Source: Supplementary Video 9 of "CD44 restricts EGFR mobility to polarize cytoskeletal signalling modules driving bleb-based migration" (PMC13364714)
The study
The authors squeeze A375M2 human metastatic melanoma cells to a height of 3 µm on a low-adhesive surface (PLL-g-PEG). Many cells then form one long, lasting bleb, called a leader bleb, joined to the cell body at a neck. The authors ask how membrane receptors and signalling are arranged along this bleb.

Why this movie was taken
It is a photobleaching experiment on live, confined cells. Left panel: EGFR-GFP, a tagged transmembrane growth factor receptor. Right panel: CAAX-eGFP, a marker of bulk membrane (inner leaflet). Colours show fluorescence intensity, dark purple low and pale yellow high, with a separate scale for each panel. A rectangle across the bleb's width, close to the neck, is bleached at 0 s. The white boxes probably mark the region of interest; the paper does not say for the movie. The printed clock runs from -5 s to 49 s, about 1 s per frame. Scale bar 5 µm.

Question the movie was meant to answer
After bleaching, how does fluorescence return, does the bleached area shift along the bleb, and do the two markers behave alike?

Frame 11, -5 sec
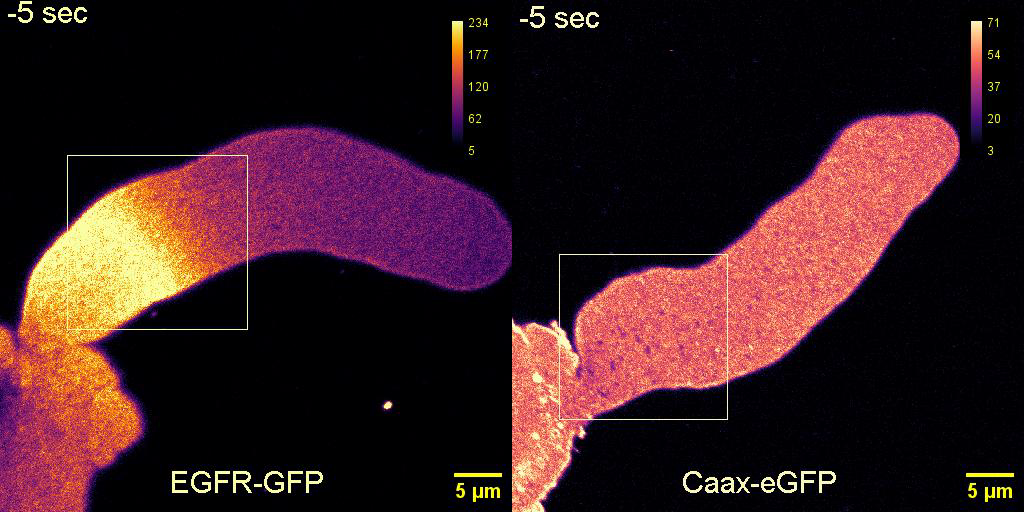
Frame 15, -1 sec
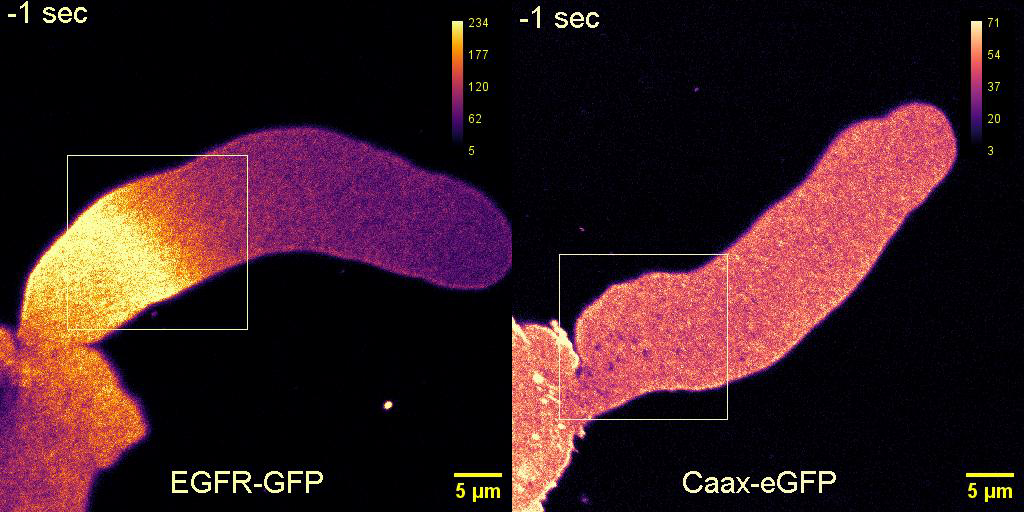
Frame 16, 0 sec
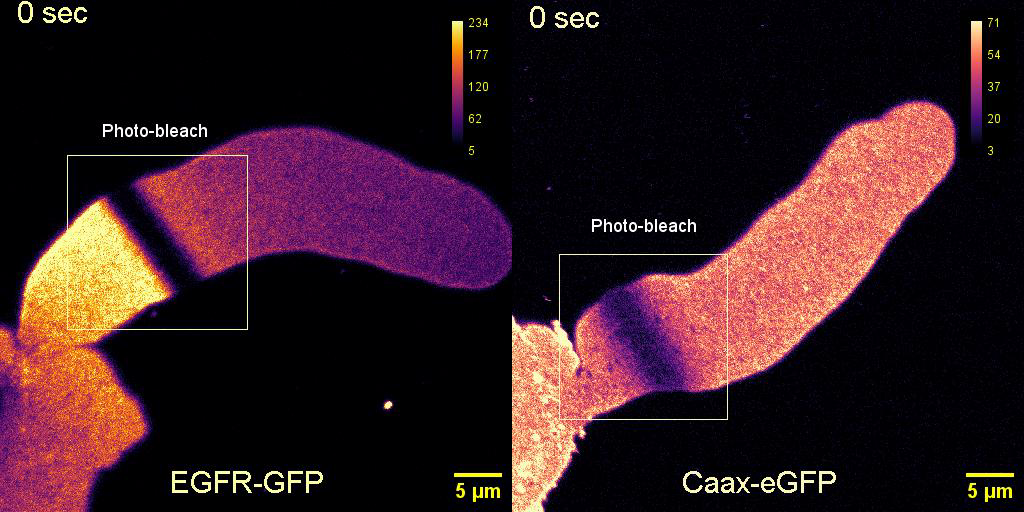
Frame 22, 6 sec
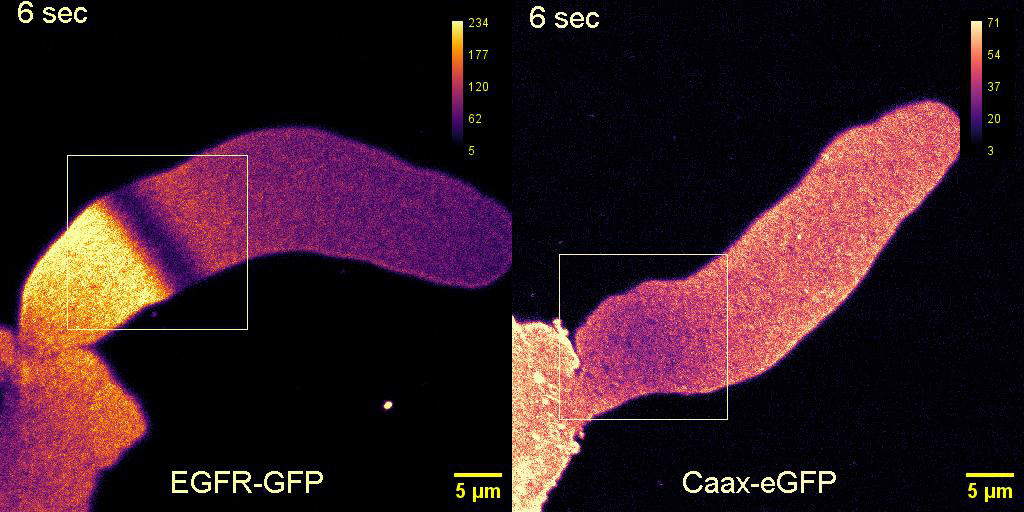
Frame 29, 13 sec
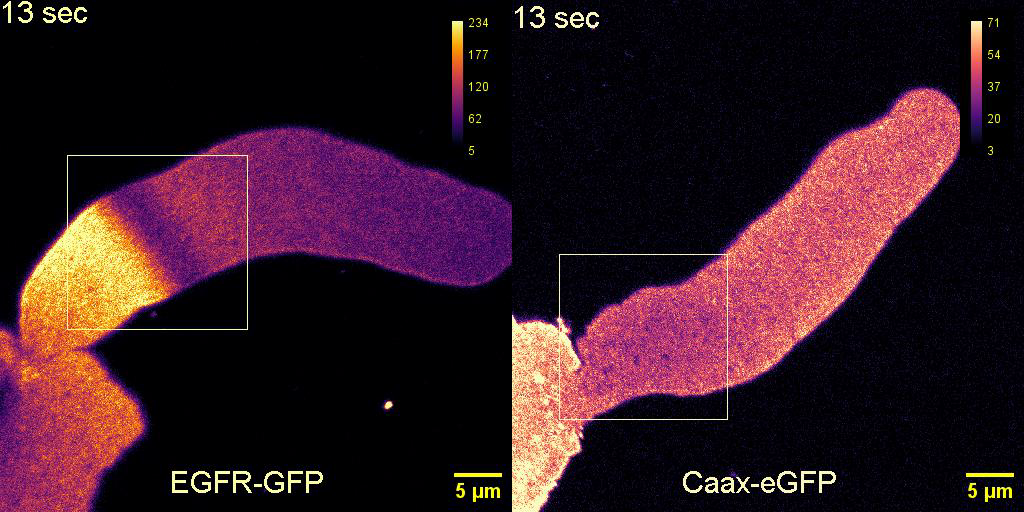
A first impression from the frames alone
EGFR is densest inside the bleb base, not at the neck or in the cell body. Seen: the base is much brighter than the neck and body, and the strip next to the neck looks dimmer still relative to the base late in the movie. Established: in leader blebs, cortical actin flows toward the neck, where myosin is concentrated. Inference: simple delivery by that flow should pile receptors at the neck, so a peak several micrometres tipward suggests release or removal at the neck, a binding partner that peaks in the base, or a neck that limits exchange with the body. Thinner geometry at the neck could contribute.

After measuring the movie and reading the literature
Receptor peak sits off the bleb neck
In five of five untreated squeezed melanoma cells examined, the receptor EGFR was densest roughly 6 to 21 micrometres inside the long bleb rather than at its neck; the source paper already states and plots this, but why the neck is dimmer remains untested.

First, what could not be tested. The deciding control, EGFR divided by a membrane marker in the same cell, does not exist in these movies, and endocytosis was not blocked. The observation is therefore confirmed, while its cause stays open.

Seen. In this cell EGFR rises from 131-150 in the adjoining body, through 170 at the neck, to 227 at 12.4 um into the bleb, and falls to 72 by 40 um. The maximum is off the neck in 55 of 55 frames, and neck/peak stays at 0.72-0.77, so the reader's late dimming of the neck strip is not supported. Four of four other control EGFR cells also peak off the neck, from about 6 um (Video 11) to 21 um (Video 6). The base exceeds the near body in 4 of 4 cells where the body is visible, but in Video 10 only late. Small bright spots at the neck in three movies go against a uniformly dim neck.

How much is geometry? CAAX, in another cell, dips 5-12% near the neck. Dividing by it leaves about 20% at the neck point but only about 7% at 2-4 um. Part, possibly most, of the dip could therefore be optical. The excess over the body is not, since CAAX is brighter there, with the caveat of internal membrane.

The source paper already reports and plots the off-neck peak. It shows the same mean hump for two other transmembrane proteins, Gt46 and LAT, which makes an EGFR-specific partner or removal unnecessary. Evidence on CD44 is mixed: the mean profile is highest at the neck, but a heat map and a single line scan peak inside the base.

The model. In the authors' equations, 0 of 20 flow-free corral cases gave an interior peak and 7 of 8 flow-coupled cases did. At the paper's weak coupling the dip is only 1-4%, and the case that matches the dip falls too steeply toward the tip (0.12 predicted, 0.38 seen, at 30 um). One jasplakinolide cell lacks a clear hump, yet the authors' mean of 11 keeps a small one. A role for flow in placing the peak is a suggestion, at 0.12.

Verdict: a real pattern, 5 of 5 control cells, already in the source paper. What is left is the base-over-body excess and an unexplained peak position, neither corrected with a same-cell membrane marker. ED Figs 1, 4, 5 and Figs 1, 7 were not opened.

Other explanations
Thin or out-of-focus neck as the whole neck dip: about 25%. CAAX correction removes about a fifth of the dip at the neck point and roughly half at 2-4 um; different cells, so not excluded. As the cause of base > body: under 10%.
EGFR-specific endocytosis or release at the neck: about 7%; no test, and Gt46/LAT share the hump.
A partner that peaks off the neck: about 25%. Evidence is mixed. Mean CD44 (Fig. 5h, n=22) and membrane-proximal actin (ED Fig. 3D) are highest at the neck, but the CD44 heat map during elongation (Fig. 6g), single CD44/ezrin/p-ERM line scans (Fig. 5k,m) and mean F-tractin (ED Fig. 3B) peak off it. In the Video 8 DMSO cell EGFR peaks at 8 um but actin at 15-26 um.
Neck limiting exchange: about 20%. In Video 6 a strip 2 um inside rose from 67 to 153 by 50-55 s, against about 35 units at 10-22 um, but it read 92 at 94-99 s on the fixed path, with body and bleb shifting and fading; bleaching was incomplete. The authors' mean near-neck recovery (ED Fig. 2B, n=18) rises steadily to about 0.37, which supports slow but open exchange.
Remnant of formation: about 25%. In Video 10 neck/peak on the displayed scale is 0.80, 0.89, 0.82 at frames 17, 19, 21 and 0.89 at frame 31; not a clean trend. Compatible with the main account.
Saturation, bleach or drift artefact: rejected; the pattern is present before the bleach.

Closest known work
PMC13364714, the source paper, is the nearest and the only paper opened (passages). Same: the off-neck EGFR maximum is stated and plotted. Left over: base brighter than near body (4 of 4 testable cells, not normalised to membrane), and the mismatch between the flow-free corral model and the off-neck maximum.
Not opened, search openings only: PMC13213987, Caveolin-1 and Piezo1 accumulate transiently in invaginations at the base of expanding blebs (other proteins, structure and time scale); PMC8253594, cofilin-1 enriched at leader-bleb necks; PMC4522647, actin organisation in leader blebs. Five searches are too few to claim absence from print.

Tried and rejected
Saturation and bleach artefact (pattern present pre-bleach). Progressive dimming of the neck strip (line-profile ratio constant; fixed-ROI step noted). A fully sealed neck (Video 6 strip refills by 55 s, though it reads lower again at 94-99 s). Flow-free corralling of the shapes tried (0 of 20); the solver's check case without coupling gave a flat profile as theory requires, but I did not reproduce the authors' ED Fig. 2K curves exactly. Methods give the flow coefficient as 0.08, the Fig. 5 legend 0.80; 0.08 was used. The first CAAX profile ran off the cell edge and was redone. A CD44 profile of Video 13 was set up but never printed, so only the by-eye view is used.

